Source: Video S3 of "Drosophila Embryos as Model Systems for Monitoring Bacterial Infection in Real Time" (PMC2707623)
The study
The authors inject bacteria or a purified bacterial toxin into living stage 15 Drosophila embryos and film the hemocytes (motile, macrophage-like phagocytes) by time-lapse confocal microscopy. They compare harmless E. coli, the insect pathogen Photorhabdus asymbiotica, and its toxin Mcf1 (Makes Caterpillars Floppy 1).

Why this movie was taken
It tests the Mcf1 gene in an otherwise harmless bacterium. A wild-type embryo was injected with E. coli that make GFP and constitutively express Mcf1 from a plasmid. Top panel: red channel, hemocytes expressing RFP (probably RFP-moesin, which marks actin; the caption says only RFP). Middle: green channel, GFP bacteria. Bottom: merge; overlapping red and green look yellow. Four optical slices were taken every 120 s; stated duration 50 min (25 frames at that interval span about 48 min). The time between injection and the first frame is not stated. No clock or scale bar is printed. There is no control embryo in this file.

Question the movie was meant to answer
How do the hemocytes and the bacteria behave over time when the bacteria express Mcf1?

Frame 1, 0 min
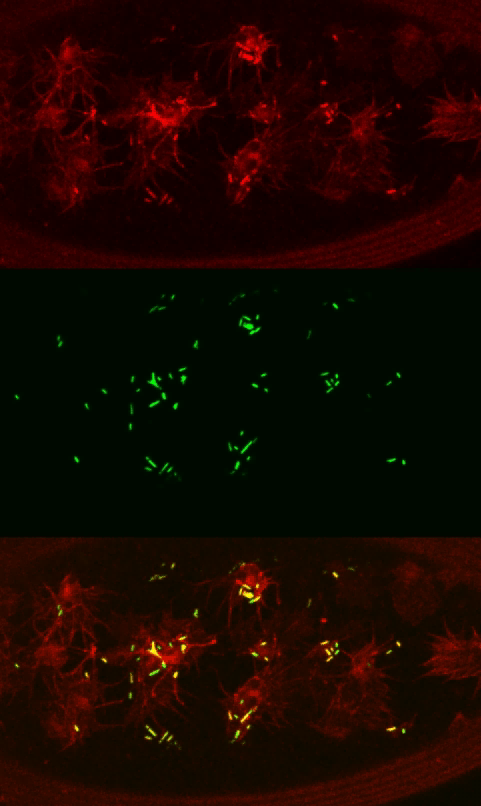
The hemocytes in this embryo are its roaming macrophages. At stage 15 they normally patrol the fluid-filled spaces under the epidermis, pushing out actin-driven lamellae and filopodia to crawl, make contact with neighbours, and capture and engulf dying cells or microbes. Harmless E. coli would be routine prey. Here the bacteria make Mcf1, a Photorhabdus toxin known from other work to damage insect hemocytes and gut, so the movie asks whether that one gene can disable the cells sent to clear it.

At this point the hemocytes still hold elaborate shapes: many are spread, with ruffled sheets and long, thin, branching processes that often reach neighbours, so their actin network has not collapsed. One frame cannot show whether those processes are still moving, and toxin exposure has already begun for an unknown time.

The bacteria are intact, GFP-bright rods. Many cluster on or in hemocyte bodies, suggesting capture and probably some uptake, while others lie apart from any clearly visible cell. Overlap with RFP does not prove engulfment, because isolated rods also appear in the RFP channel. Rods of similar GFP brightness differ several-fold there, so simple bleed-through does not explain it and the source is unknown. The few optical slices may also fail to separate bacteria inside a cell from those above or below it.

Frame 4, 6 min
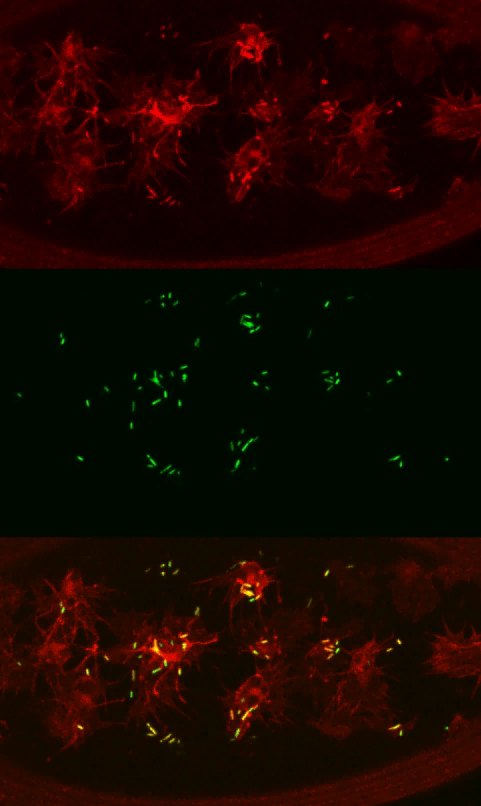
The hemocytes are almost static. In healthy stage 15 embryos, lamellae and filopodia visibly remodel within a minute or two, yet here most cells keep the same long, branched processes for six minutes, and none crawls to a new position. This answers the question left open by the first frame: those elaborate shapes are largely held, not actively renewed. The actin network is still in place, but its turnover has probably stalled, which fits Mcf1 acting before filming began. Without a control in this file, injection or imaging stress cannot be excluded.

Bacteria on the hemocytes keep nearly the same arrangement, so they are probably held on or inside the cells. By contrast, the rods in a loose group beyond the hemocytes, near the embryo's edge, change position between frames, as bacteria free in the body fluid would. No hemocyte visibly reaches out to capture them. The slight changes in the cell at the far end could be focus or drift.

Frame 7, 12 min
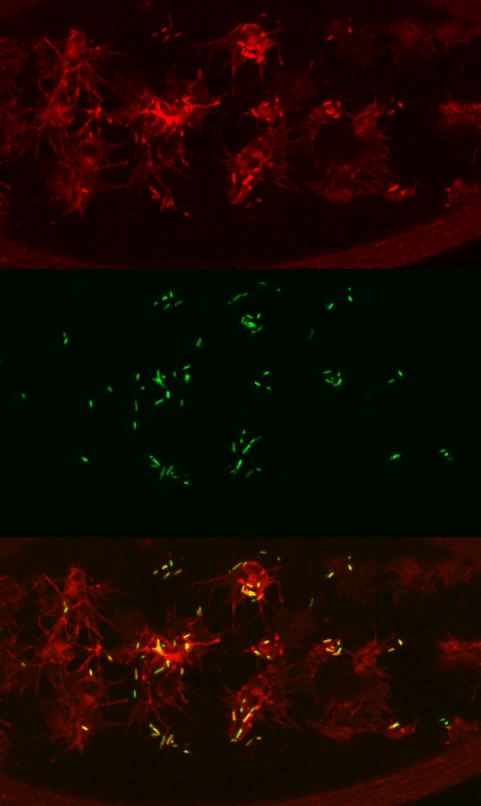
The hemocytes remain stalled. Most, including the large branched cell and its neighbours toward the near end, keep the same long processes after 12 minutes, and none has crawled away, which strengthens the case for an actin network that persists but barely remodels.

The exception is the spread hemocyte sheet toward the far end. Its thin middle fades between 8 and 12 minutes, leaving a rounded dark gap bordered by cell bodies and spikes. A lamella may have retracted or torn, but underlying tissue could also have pushed it out of the few slices. Depth change is credible because the far-end hemocyte blurs and loses visible spikes while additional rods come into view nearby, supporting the earlier suspicion of focus or drift.

In the compact cluster next to the gap, one rod swings round to lie against its neighbour while the others hold their places, so even a hemocyte-associated rod can shift a little. Most other hemocyte-associated rods stay put. The loose group near the embryo's edge keeps rearranging without a hemocyte reaching for it. Rods remain intact and GFP-bright, so there is no visible sign of digestion.

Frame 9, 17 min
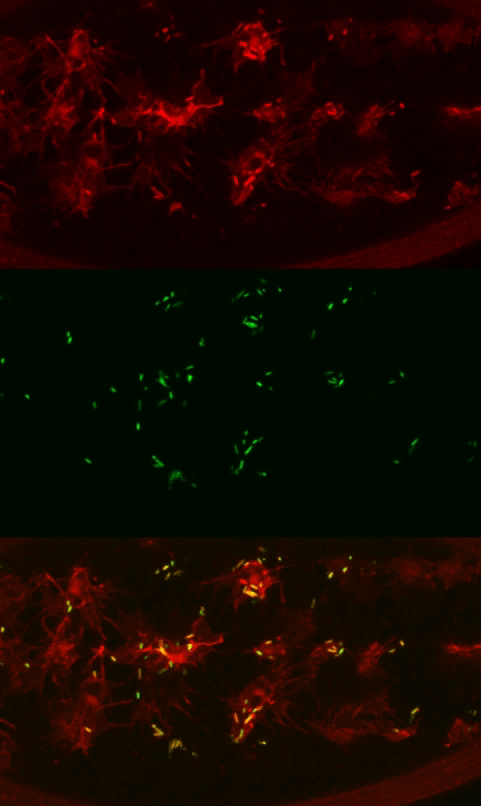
Most hemocytes remain stalled, but they are being carried. The near-end cells keep the same bodies and main branches while they and their rods move together toward the far end, by about one bacterial length since the start; cells in the middle move roughly half as far. A graded, shared displacement is what deforming tissue beneath passive cells would give, and none crawls toward bacteria.

The far-end sheet drops further out of view. The spiky strand along the far side of the gap fades in steps at 15 and 17 minutes, leaving the upper hemocyte as a compact body apparently separated from the spread cell below. Loss of contacts, possibly under toxin damage, is one reading. A depth change is more likely: the fine processes beneath the large branched hemocyte fade over the same frames, several rods there dim with them, and the neighbouring far-end cell shrinks to a blurred streak. Actin loss would not dim bacteria.

Rods on hemocyte bodies hold their pattern, as cargo or firmly attached bacteria would. Those near the embryo's edge gather into a blurred fan beside a fixed pair, and others near the far end change position, so these rods can move but some stay within a small pocket. No new capture or loss of GFP from digestion is evident.

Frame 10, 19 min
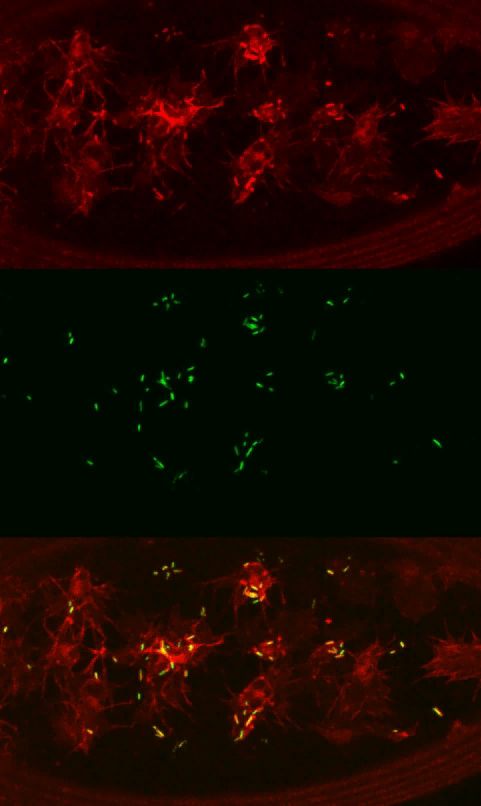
The hemocytes most likely have not lost or regrown anything here: the imaged depth has shifted back. Within one interval the far-end hemocyte shows its broad, spiky lamella again, the thin sheet and strands refill the gap between the compact cell and the spread cell below, and the fine processes under the large branched cell return. The outer tissue along the embryo's edge also appears broader at the same time. Several cells rebuilding at once, in a population that has barely remodelled, is much less likely. The far-end links that faded between 12 and 17 minutes were therefore probably out of the slices, so they are not evidence of toxin damage.

The near-end hemocytes still hold their main branches without crawling, so the stall stands. Rods on hemocyte bodies keep their pattern. The fan near the edge has thinned to a few faint rods, and a rod near the far end lies in a new place with no hemocyte touching it, so these probably remain uncaptured.

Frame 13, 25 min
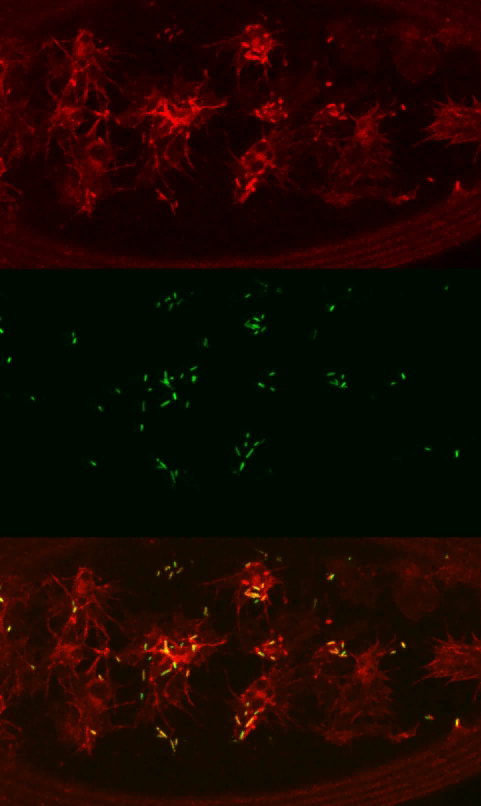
The hemocytes are still holding rather than working, while the tissue they sit on moves. Over six minutes the large branched cell and its near-end neighbours keep the same thick branches and thin processes, and no cell body advances relative to its neighbours. Since the start, though, near-end cells and their rods have been carried toward the far end by nearly two bacterial lengths, middle cells by about half that, and the far-end cell hardly at all; further hemocytes and rods enter view behind them. The tissue between is shortening under passive passengers. In other stage 15 embryos the nerve cord shortens from tail to head (PMC10390342), a possible cause here.

A static but intact actin scaffold for 25 minutes suggests impaired remodelling rather than filament breakdown, probably from Mcf1, though no control here excludes injection or imaging stress. The far-end hemocyte blurs at 23 minutes and regains its spikes by 25, which again fits shifting depth.

Some rods are not held firmly. The single rod near the far end at 19 minutes has given way to two separate rods by 25, and the group near the embryo's edge shifts within its small patch. No hemocyte extends toward either. Rods on hemocyte bodies stay in nearly fixed patterns and discrete. Their GFP is about a quarter dimmer than at the start, probably from bleaching because loose rods dim too, so digestion is not evident.

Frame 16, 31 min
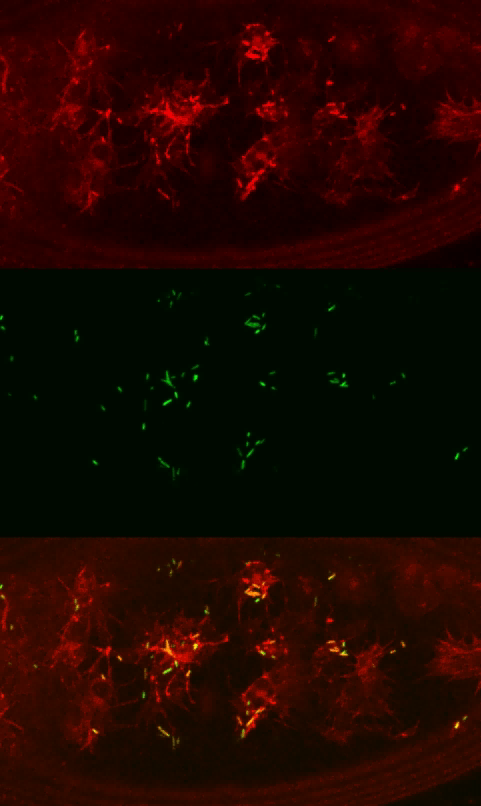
The hemocytes stay stalled until 29 minutes, with the same bodies and branches, and then their appearance changes within a single interval. At 31 minutes the near-end cells lose many of their finest processes while diffuse haze rises around them, and the far-end cell's spikes blur too. So many separate cells changing together suggests another depth shift, with overlying tissue probably entering the slices, rather than sudden actin breakdown.

The large branched hemocyte is less clear-cut. Its lower processes now look thicker, brighter and beaded, and the fine tips beyond them are faint. Different parts of the branches may have come into focus, but filopodia collapsing or retracting, possibly from Mcf1, could look similar. If the thin tips return, depth was the cause.

Rods on this and other hemocytes keep nearly the same pattern, so even if processes are changing, the cells have not released their bacteria. The loose group near the embryo's edge rearranges again, still without a hemocyte reaching for it.

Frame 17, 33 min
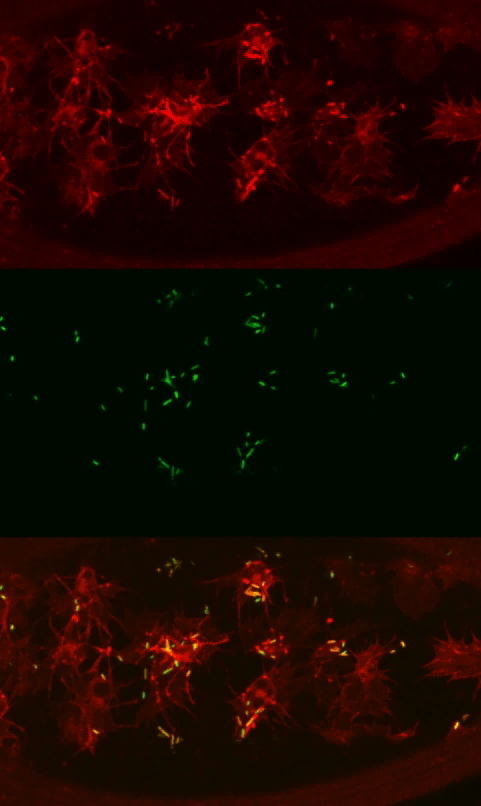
The hemocytes' fine processes are back, so the test set at 31 minutes points to depth: these cells had not suddenly lost filopodia. Within one interval the near-end cells again show their long, branching processes in much the same places, the far-end cell recovers its sharp spikes, and the haze clears. Below the large branched hemocyte, thin tips again extend toward the same rods, and its processes look more continuous, although one branch stays somewhat beaded. That corrects my suggestion of possible collapse or retraction there.

The actin scaffold therefore survives at 33 minutes, still without visible crawling or new reach toward bacteria. A block in remodelling remains the best reading, with Mcf1 the probable but uncontrolled cause.

Rods on hemocyte bodies keep their pattern and remain GFP-bright, so they are still held without visible digestion. The loose group near the embryo's edge rearranges slightly, and extra rods appear along that edge; these probably came into the slices or drifted in, since one interval is too short for bacterial growth to explain them.

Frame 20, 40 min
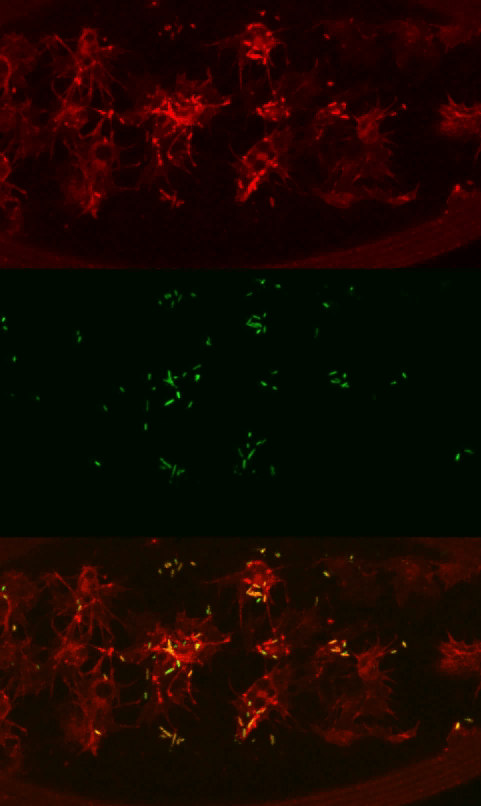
The hemocytes are still holding their shapes without patrolling. The near-end cells and the large branched hemocyte keep the same bodies and main processes through 40 minutes, and no cell body crawls toward bacteria. A persistent actin scaffold with little remodelling, probably Mcf1-related, remains the best reading.

The far-end hemocyte is the main exception: from 35 minutes its lower margin blurs and its inward-pointing spikes disappear, while its upper spikes persist. The thin sheet of the neighbouring spread cell also fades. Local retraction is possible, but the outer tissue along the embryo's edge changes too, so a tilt or depth shift is more likely, as when these cells faded and recovered earlier.

Between the far-end cells and the embryo's edge, a lone rod turns through several orientations but has stayed within about one bacterial length of the same spot since early in the movie. A rod free in open fluid should have wandered away, so it is probably tethered at one end or trapped in a tight pocket; in other stage 15 embryos the ventral body space is very narrow (PMC5714436). Another rod comes into clear view beside the lower rod-laden hemocyte and stays there, without a visible capture. Rods on hemocyte bodies keep their pattern; their slow GFP fading is shared by loose rods, so digestion is still not evident.

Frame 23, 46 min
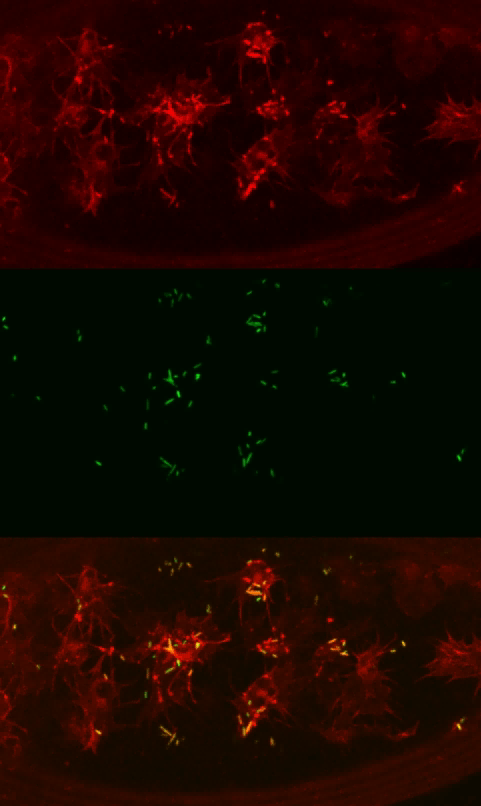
The hemocytes remain stalled but structurally intact at 46 minutes. The far-end cell regains its lower spikes and broad margin within one interval, between 42 and 44 minutes, just as the outer tissue along the embryo's edge changes outline. That favours the tilt or depth shift proposed at 40 minutes over local retraction. The near-end cells and the large branched hemocyte keep the same main processes, and no cell body advances.

Keeping actin-rich branches while barely reshaping them fits a block in actin turnover or its control better than loss of filaments. Genetic work has linked Mcf1's effect on hemocytes to endocytosis and the actin regulator Rac, so toxin acting from inside the cell is plausible, though this movie cannot test that.

Most rods on hemocytes stay in place and GFP-bright, without visible digestion. The lone rod between the far-end cells and the embryo's edge still turns, and the pair at the far end rearranges, with no hemocyte reaching for them.

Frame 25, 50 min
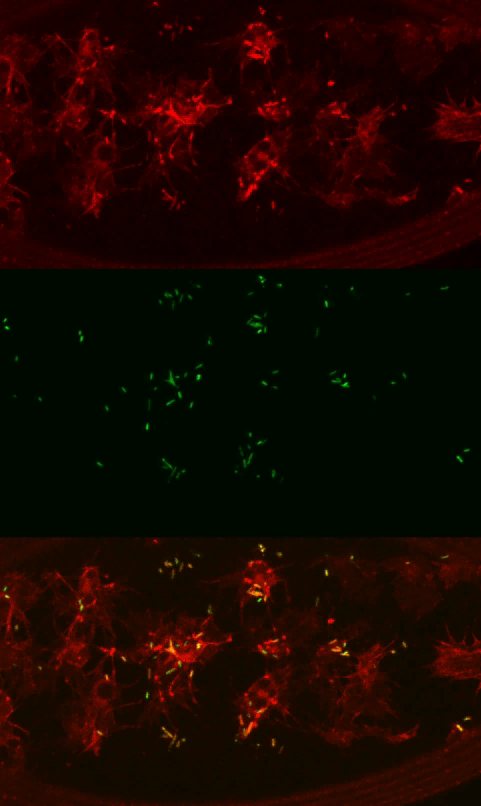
The hemocytes end the movie as they began: intact, branched and almost immobile. The large branched cell and its near-end neighbours keep the same bodies and main processes, and no cell crawls. Some near-end fine processes soften at 50 minutes, this time without a rise in haze. The tissue along the embryo's edge changes outline and extra rods come into view, so another depth shift is likelier than late filament loss, but with no later frame recovery cannot be tested.

Most rods on hemocytes keep their pattern without clearly multiplying. Their GFP has dimmed since the start, as it has in loose rods, which fits bleaching rather than digestion. Extra rods along the edge and beside the lower rod-laden hemocyte probably entered the slices. The lone rod turns again without leaving its spot and the far-end pair separates, still unpursued.

Over 50 minutes, then, the hemocytes hold bacteria but do not visibly hunt. Mcf1 probably blocks actin remodelling while sparing the scaffold. In the study's companion embryo, hemocytes given E. coli without the toxin keep crawling and reshaping, which supports that reading; a side-by-side embryo with the same bacteria lacking only Mcf1 would settle it.

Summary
Embryonic hemocytes normally patrol by remodelling actin into lamellae and filopodia, then engulf microbes. Here they meet E. coli making Mcf1. At 0 min the cells are already spread and branched, many with rods on or in them. Through 50 min the large branched cell and its near-end neighbours keep their main processes, and no cell visibly crawls or reaches for a loose rod. Shape losses in the far-end cells at about 12–17 and 35–42 min reversed within one interval (by 19 and 44 min), and near-end losses at 31 min reversed by 33 min, so depth shifts explain them better than collapse. Most hemocyte-associated rods keep their arrangement, so they are probably held, without clear multiplication. Their GFP dims by roughly a third or more, as it does in loose rods, which points to bleaching. Several loose rods turn or rearrange but stay in one small patch, so they are probably tethered or trapped in narrow spaces. Actin turnover is therefore probably stalled while the scaffold survives. Mcf1 is the likely cause, acting before filming.

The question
The movie answers the descriptive part: hemocytes stay branched but nearly immobile, hold their bacteria and do not pursue others. It contains no control and no earlier, motile period, but companion movies from the study help. After ten frames, and allowing for passive drift, local hemocyte shape still correlates at about 0.93 here and with purified Mcf1, and 0.86 with Photorhabdus. It falls to about 0.58 with ordinary E. coli (Video S2) and 0.52 with BSA. Scales, labels and frame intervals differ, so these values are only a guide. In the E. coli embryo hemocytes crawl and rods are gathered into clumps; here rods keep their places. Injection or imaging alone is therefore an unlikely cause, and Mcf1 a likely one, though E. coli differing only in that gene were not compared here. Rods stay fluorescent for 40 min in that control too, so lasting GFP does not show failed digestion. Unexplained rod signal in the RFP channel and the few slices prevent separating engulfed from attached bacteria, and two-minute sampling could miss brief filopodial movement.

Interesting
1. The tissue beneath is probably shortening. Near-end hemocytes and their rods move together toward the far end by about two bacterial lengths, middle cells about half that, far-end cells hardly at all, mostly before 25 min. If this is the ventral side, nerve cord condensation, which at stage 15 shortens the cord from tail to head (PMC10390342), could carry the stalled cells; whole-embryo deformation is another option. Displacement: sure; cause: moderate to low. Test: co-image a nerve cord marker.

2. The large branched cell's lower processes look somewhat beaded late in the movie, and the middle one is modestly brighter, while the others are not. Depth could explain this, but slow local actin rearrangement remains possible. Low confidence. Test: deeper, faster stacks with membrane and actin markers, with and without Mcf1.

3. Rounded RFP-poor spaces sit in the lower rod-laden hemocyte from the start and in a near-end cell by about 8–12 min, and then persist. Similar spaces fill hemocytes in the BSA control, and stage 15 macrophages normally carry vacuoles from engulfed dying cells (PMC7428013), so these are probably old meals rather than a toxin effect. Moderate confidence. Test: Rab5, Rab7 and acidity reporters in matched embryos.

